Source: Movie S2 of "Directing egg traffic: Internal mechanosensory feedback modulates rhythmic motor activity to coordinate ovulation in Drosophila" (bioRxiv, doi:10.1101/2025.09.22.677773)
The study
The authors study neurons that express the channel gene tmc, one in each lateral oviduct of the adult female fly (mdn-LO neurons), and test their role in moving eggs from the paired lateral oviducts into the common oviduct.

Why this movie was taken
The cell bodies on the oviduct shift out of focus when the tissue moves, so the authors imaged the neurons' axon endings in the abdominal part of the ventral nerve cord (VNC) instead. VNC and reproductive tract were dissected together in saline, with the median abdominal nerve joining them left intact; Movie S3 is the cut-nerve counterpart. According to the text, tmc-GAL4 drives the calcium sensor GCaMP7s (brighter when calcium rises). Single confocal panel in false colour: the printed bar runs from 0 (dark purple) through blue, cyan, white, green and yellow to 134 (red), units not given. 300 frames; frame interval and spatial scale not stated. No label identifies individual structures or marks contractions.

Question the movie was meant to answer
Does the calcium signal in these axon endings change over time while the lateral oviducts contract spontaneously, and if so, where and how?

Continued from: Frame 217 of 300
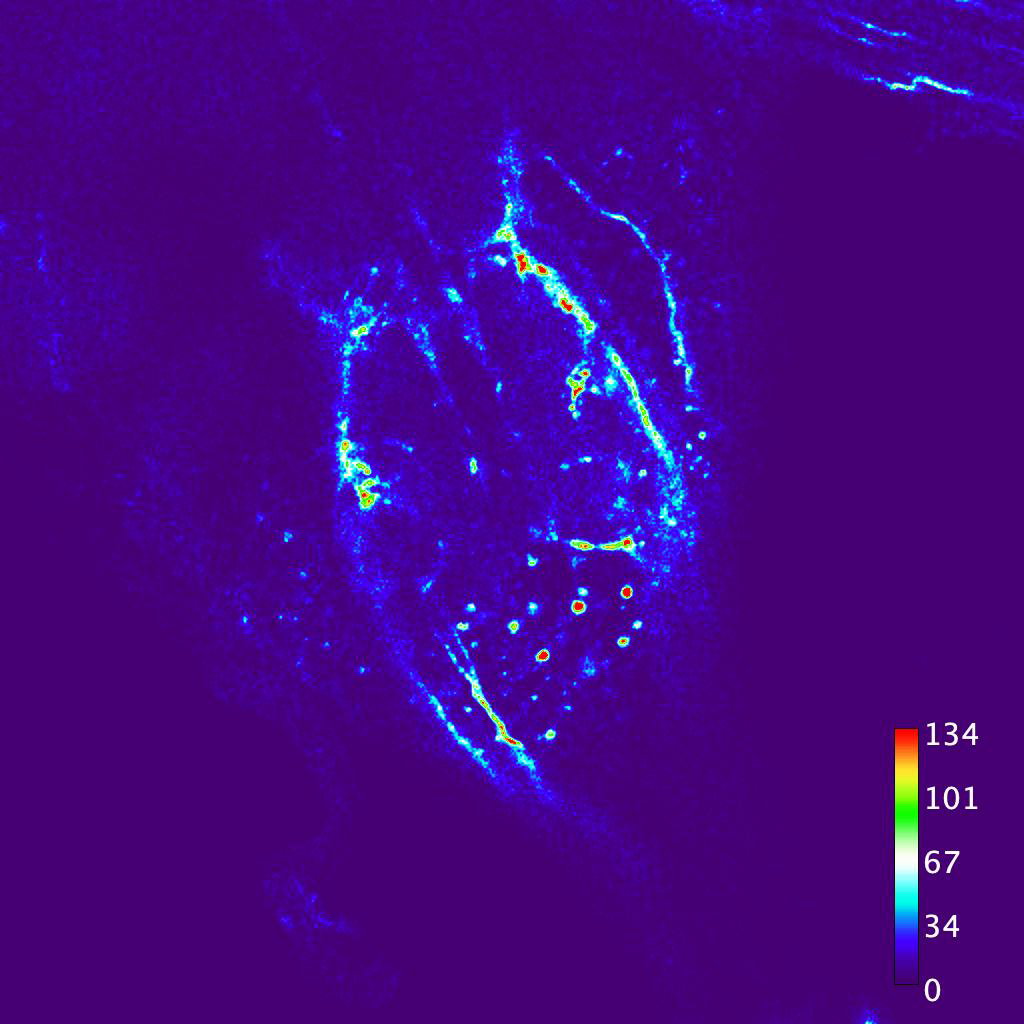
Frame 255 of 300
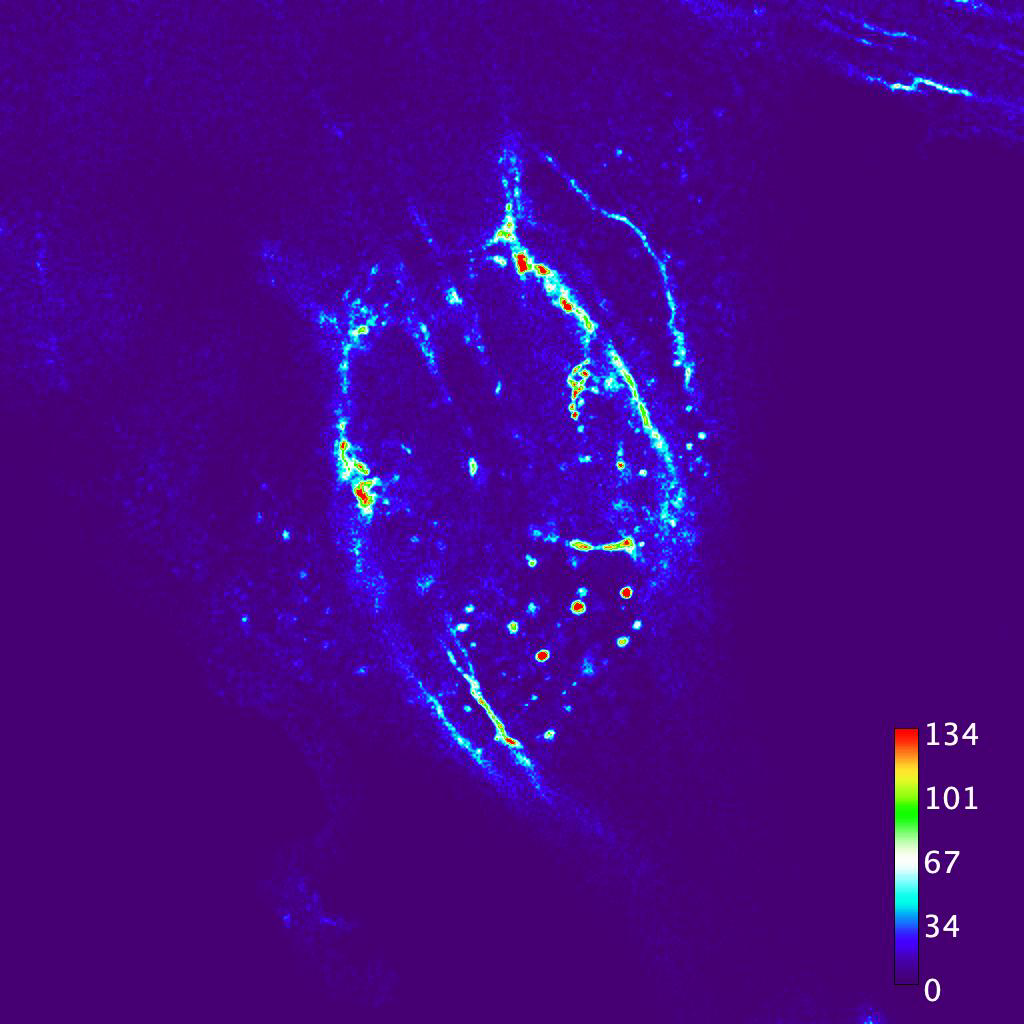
Calcium is rising again in the lowest varicosities of the flank that fired at frames 107, 156 and 188. The rise starts around frame 253: the lowest bead group fills toward the top of the scale over several frames, with the tract below it and the branches just inside brightening together and the fibres toward the nerve faintly. The onset is slower than at frame 107 and the tract and branches rise less, but the lowest varicosities, starting from a higher level, climb by nearly as much. A slower or more drawn-out spike train would fit.

The stretch before it was not quiet. At frames 224 to 225 this flank gave a brief pulse, half gone within two frames, that lit the same midline-directed string of branches as at frame 156, with a weak rise in varicosities and tract. That repeat, with no comparable jump in tissue position, makes a focus artefact unlikely and suggests one particular neuron or branch set firing again.

The opposite side's fine branches and upper tract remain on their raised plateau, and the transverse process and round spots hold nearly steady.

This flank's onsets now lie roughly 30 to 50 frames apart, loosely recurrent rather than clocklike. Repeated contractions could supply such drive, but this movie does not record them alongside.

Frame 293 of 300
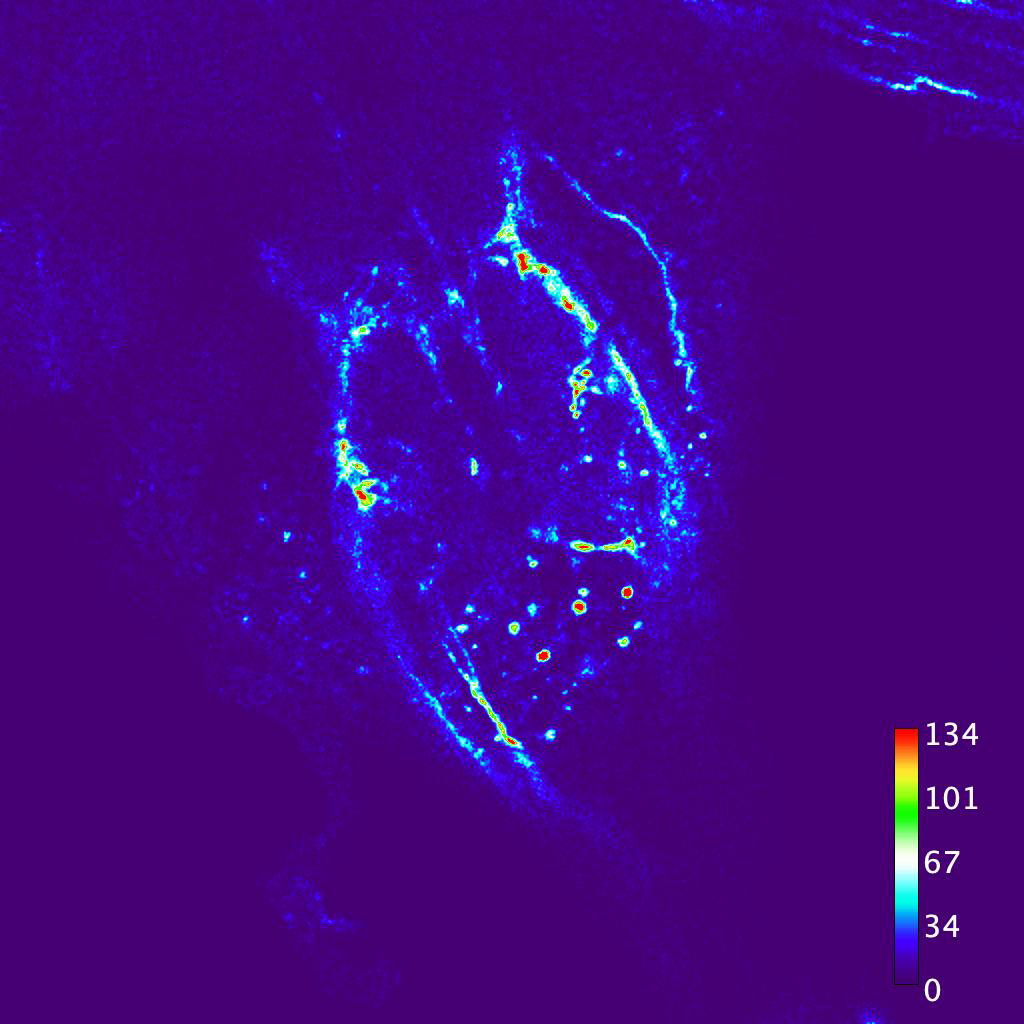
The rise that began near frame 253 becomes a sustained burst. The lowest varicosities peak between about frames 256 and 264, roughly a quarter above their level before it, while the tract toward the nerve, the branches just inside it and the fibres nearer the nerve peak around frames 256 to 258. All then decline slowly: about half of the rise is gone near frames 268 to 274, and a part of it remains at frame 293. This is several times slower than the pulses at frames 156 and 224.

So long a signal suggests continued spiking or slow calcium clearance rather than one short volley; the brightening of the nerve-side fibres again fits activity in an axon running to or from the nerve. The flank shifts slightly, but the whole connected set rises and falls together while the round spots and transverse process stay level, so focus cannot account for it.

The opposite side shows no comparable burst. Its fine branches and upper tract stay on the plateau reached after frame 183, drifting down only slightly, which shows that this side has not returned to its earlier resting level. Whether the oviducts contracted during this burst cannot be judged here.

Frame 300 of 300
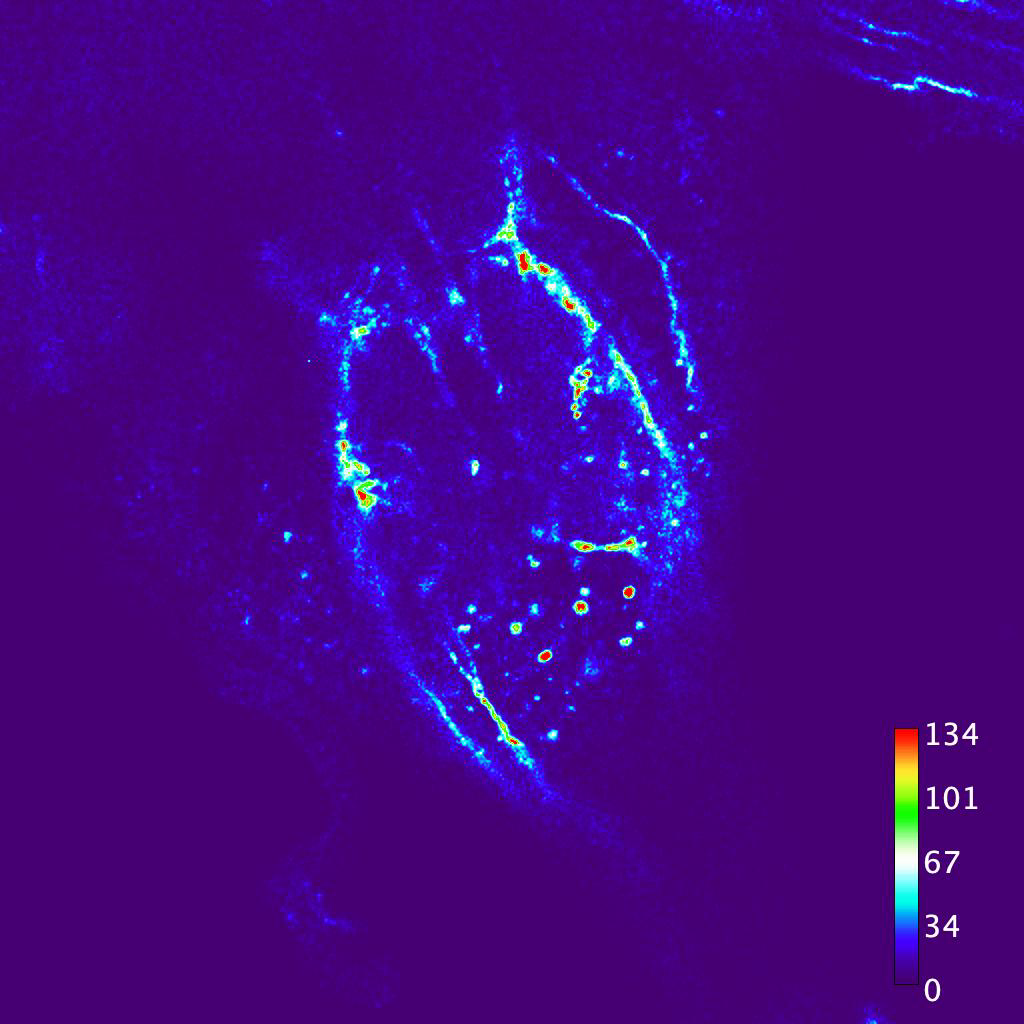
The recording ends with neither arbor fully back at rest. On one flank the varicosities are still settling after the burst near frame 255, and on the other side the fine branches and upper tract keep the plateau they reached after frame 183. No new burst appears in these last frames, although a slight tissue shift occurs at the very end.

Over the whole movie, terminal calcium does change, in local rises at recurring sites: in the fine branches near frames 30 and 177, with a second wave at 183 that also takes in the long tract, and on the opposite flank near 107, 156, 188, 224 and 255. The flank's events fall roughly 30 to 50 frames apart. Some last only a few frames, others tens of frames, and they do not all use the same branches, so more than one neuron or branch set is probably active on a side.

Oviduct contractions could trigger these bursts through the intact nerve, but no contraction record accompanies them. The cut-nerve movie can test whether they need that connection; linking them to contraction itself would require recording both together.

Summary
The mdn-LO neurons link each lateral oviduct to the abdominal VNC through the median abdominal nerve. They probably sense deformation of the duct wall: stretch or compression would trigger spikes, and calcium entering the central endings would brighten GCaMP7s and promote transmitter release.

Over the movie, calcium rises repeatedly in local sets of endings. Fine beaded branches inside the long tract flare at frames 29 to 31 and again from 177, with a second wave at 183 that adds the upper and lower tract. The opposite flank rises near 107, 156, 188, 224 and 255, roughly 30 to 50 frames apart. A transverse process declines from saturation early on, reaches a minimum near frame 40 and partly recovers.

The events differ in duration. Those at 30, 156, 188 and 224 are half gone within about two to three frames of their peak; those at 107 and 255 last tens of frames; after 183 the fine branches settle on a plateau that persists to the end. Spike bursts in separate axons, more than one of them possibly on the same side, would explain this.

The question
The movie answers this partly. Calcium in the endings does change, at recurring sites on both sides. Round spots and the transverse process show no matching steps, which argues against a general focus or illumination change. At 107 and 255 the fibres toward the nerve brighten too, as expected for activity in axons running through it.

The link to contraction is not shown: no contraction record accompanies the signal, and slight tissue shifts occur with only some rises and often without any. In the cut-nerve movie, a beaded branch group beside one tract still rises twice, near frames 44 and 236. It is a single, separate preparation, but it shows that not every rise in tmc-GAL4 endings needs the nerve; central input or another labelled neuron could cause some here as well. Without a frame interval, rates cannot be given, and the source neuron of each ending is unconfirmed.

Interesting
1. Both sides stay raised after bursts: the flank's varicosities remain about a quarter above their earlier level at frame 145, and the fine branches about half again as bright after frame 200. Continued low-rate firing, slow clearance or store release could sustain this, perhaps prolonging transmitter release. Confidence in the persistence is fairly high, in its cause low. Silencing spikes after a burst, or blocking stores, would separate these.

2. The flank fires in at least two patterns. Frames 156 and 224 light the same midline-directed string of branches briefly, without a clear nerve-side signal; frames 107 and 255 involve the tract and nerve-side fibres and last longer. Two tmc-GAL4 neurons, perhaps only one of them entering through the nerve, could explain this. Confidence in the patterns is moderate to high. Labelling single neurons, then cutting the nerve during imaging, would test it.

3. The main bursts on the two sides do not coincide, yet the separation is not complete: two isolated beads opposite the flank flash at frames 108 to 109, and the flank's small pulse at 188 follows the other side's wave by about five frames. Crossing neurites or weakly shared drive could produce this. Confidence in the flash is moderate and in coupling low, because chance could explain the timing. Deforming one oviduct at a time while imaging both sides would distinguish these.

